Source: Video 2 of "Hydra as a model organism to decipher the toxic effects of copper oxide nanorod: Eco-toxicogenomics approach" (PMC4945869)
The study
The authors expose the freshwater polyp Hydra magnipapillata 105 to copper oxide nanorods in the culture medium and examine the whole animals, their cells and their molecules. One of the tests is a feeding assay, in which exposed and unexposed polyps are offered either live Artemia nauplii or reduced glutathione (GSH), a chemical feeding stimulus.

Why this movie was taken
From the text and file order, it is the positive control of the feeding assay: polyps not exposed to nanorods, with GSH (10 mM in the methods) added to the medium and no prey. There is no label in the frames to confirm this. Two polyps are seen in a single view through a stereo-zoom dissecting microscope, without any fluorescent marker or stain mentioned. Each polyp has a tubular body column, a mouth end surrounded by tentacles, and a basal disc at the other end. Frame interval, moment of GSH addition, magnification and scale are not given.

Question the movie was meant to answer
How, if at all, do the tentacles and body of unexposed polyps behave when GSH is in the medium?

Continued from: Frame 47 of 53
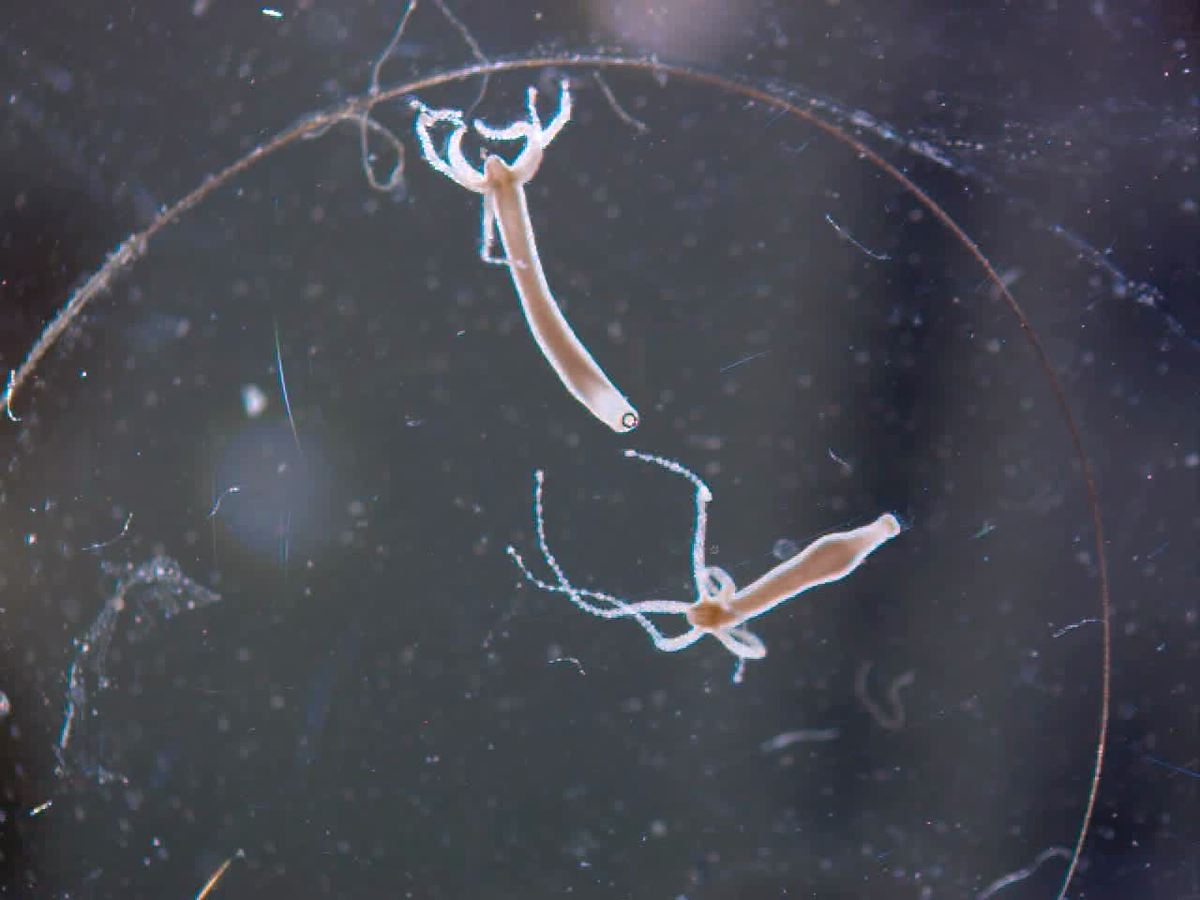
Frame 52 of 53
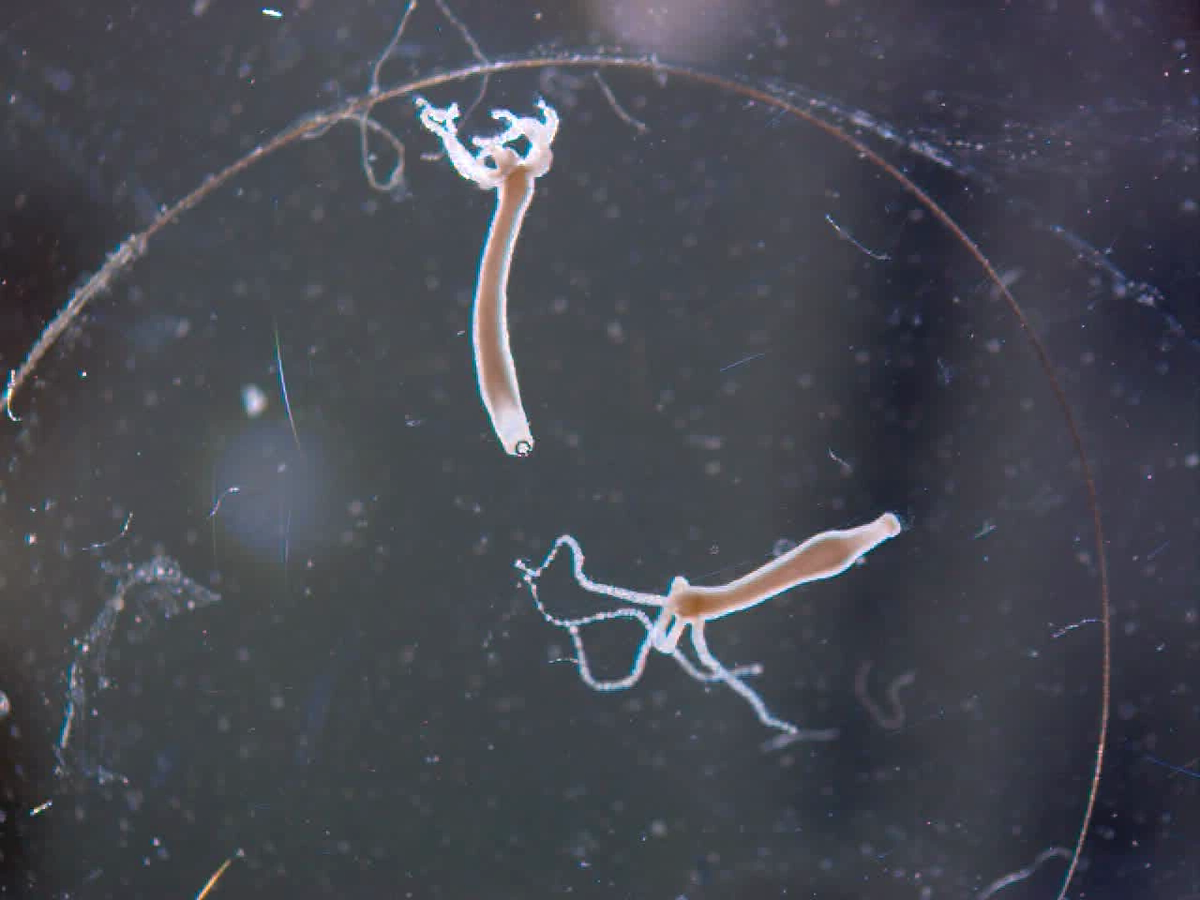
Writhing persists in both crowns almost to the end of the movie, still without settling into a feeding posture. The neighbour's tight ring and folded loop beside the head open into long arcs within moments, so muscle relaxation undoes that mouthward coiling. Its tentacles then extend, two of them back alongside the column, before one folds into a narrow hairpin against the head and the tentacle reaching toward the other polyp is withdrawn. Its column lengthens by just under a tenth on the fixed foot.

That reaching tip had come very close to the once-slender polyp's foot, apparently touching it, yet no column contraction followed. This only weakly argues against touch as the trigger for the first contraction, because the animal has fired no strong column contraction since its crown began to writhe and may be less ready to. The once-slender polyp keeps its column length while its loose foot swings abruptly, then drifts, probably levered again by its crown. Its tentacles extend briefly, then shorten into thick hooks, one arching over the hypostome. This activity without prey fits a GSH response, but no mouth opening is resolved.

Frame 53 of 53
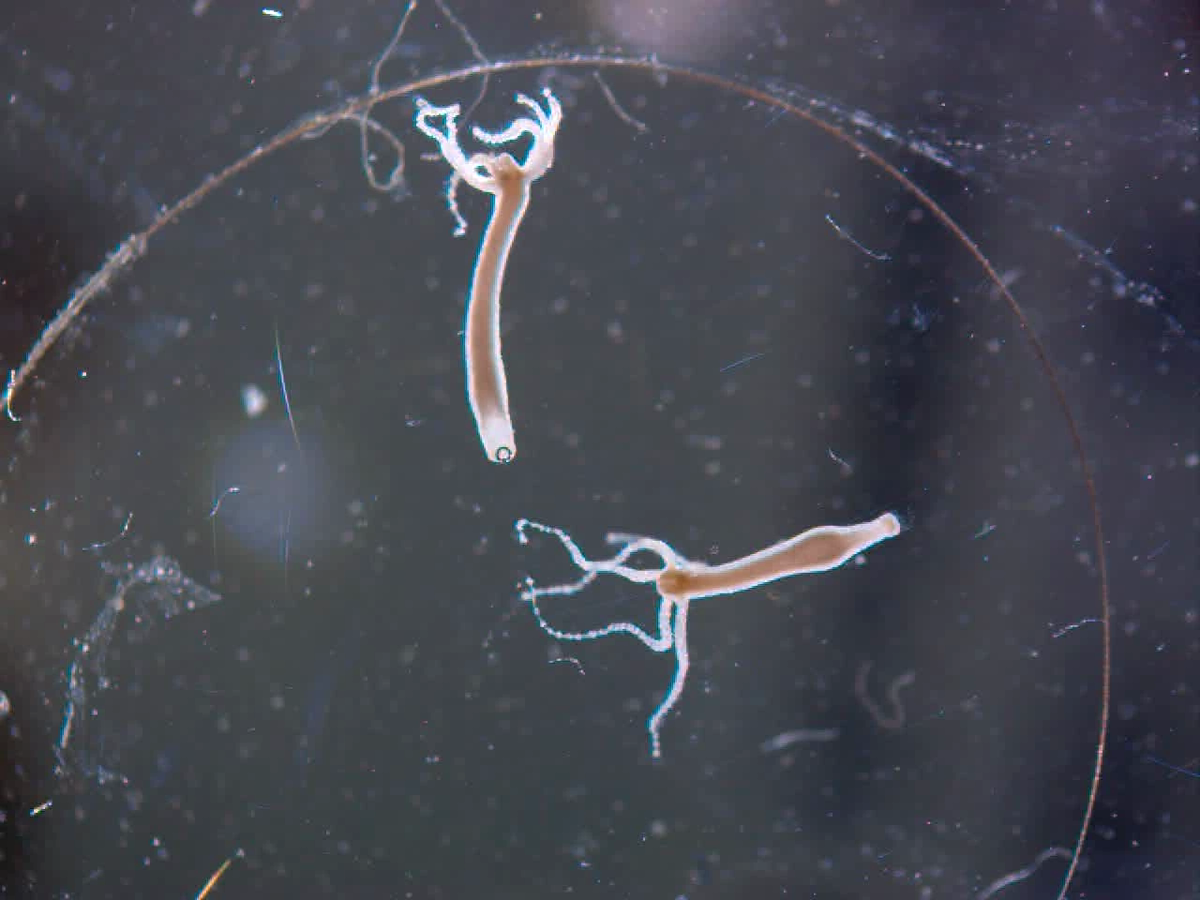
Both polyps end the movie still writhing, with their tentacle muscle contracting and relaxing in different patterns while their columns keep nearly the same length. In the neighbour, the narrow hairpin against the head is no longer held. One tentacle that reached back beneath the column now extends sideways from the head, and another arches out on the opposite side. Its head swings slightly about the fixed foot, probably pulled by the shifting crown. In the once-slender polyp, the thick hooks partly lengthen, one tentacle now hangs beside the column, and the loose foot drifts sideways.

No tip rests at a mouth, and the visible hypostome shows no resolved gape. Overall, tentacle activity began after the probable GSH addition and lasted without prey, which supports a chemical trigger for writhing. The movie does not show the full feeding response, and without a medium-only addition for comparison, disturbance by the pipette cannot be wholly excluded.

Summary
Each Hydra is a fluid-filled, two-layered tube whose epithelial cells are also its muscle, coordinated by a nerve net. At frame 1 both polyps hold long, slack tentacles. The slender polyp contracts once by frame 5, before a pipette-like tip, probably delivering GSH, appears at frames 6–7. It contracts again at frames 8 and 11–12, and by frame 13 its column is little more than a third of its starting length. The neighbour bends a tentacle locally at frame 8 and writhes by frame 11; the slender polyp joins from about frame 14. Tentacles then coil, kink and re-extend without synchrony to frame 53. From about frame 13 the slender polyp fires no more strong contractions and its column regains length steadily, to roughly three quarters of the start, while its tentacles become short and hooked. The neighbour keeps its foot fixed; its column lengthens by almost a fifth to frame 11, shortens by more than a third to frames 27–33, then recovers partly. Brief folds near the head (frames 13, 40, 47) reopen.

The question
After the probable GSH addition, unexposed polyps writhe persistently without prey: their tentacles bend, coil and shorten, sometimes close to the head. Both columns shorten after the addition, but differently: the slender one in abrupt steps by frame 13, as it had also done before the tip appeared, the neighbour gradually over frames 13–25, when the slender one was already re-extending. No common body response is therefore shown. The movie answers partly. Frames 1 and 5 against 11, 19, 22 and 33 show the tentacle change, and frame 53 shows that it persists. No tip is held at a mouth and no gape is resolved; in other work GSH made all Hydra curl their tentacles completely within minutes (PMC4212090), so full feeding behaviour is not demonstrated here. The addition is unlabelled and lacks a medium-only comparison, so mechanical disturbance remains possible, though the long duration favours a chemical cue.

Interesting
1. The slender polyp's strong contractions stop as its crown starts to writhe, and its column lengthens while its tentacles stay shortened (frames 13–53). Feeding activity might suppress the contraction circuit, or fluid from shortening hollow tentacles might help fill the column. The neighbour, which shortens while writhing, argues against a fixed rule. Calcium imaging of neurons and epithelial muscle during GSH addition would test this.

2. The loose polyp moves toward or around tentacle tips that stay in place (frames 22–33), and one tip that lets go appears to grip again at a new place. Its tentacles may act as temporary anchors, perhaps through sticky stinging capsules, while a bubble-like body on the basal disc may prevent foot attachment. Anchoring is fairly likely; the bubble's role is a guess. Side-view imaging, capsule staining and bubble removal would help.

3. The neighbour writhes by about frame 11, its companion strongly only from frames 14–19, although the pipette was no closer to the neighbour's crown when it stirred the water. Uneven flow, or a different threshold set by feeding state, could explain this. With two animals, confidence is low. Uniform GSH perfusion, dye-tracked delivery and medium-only controls across many equally starved polyps would separate these.

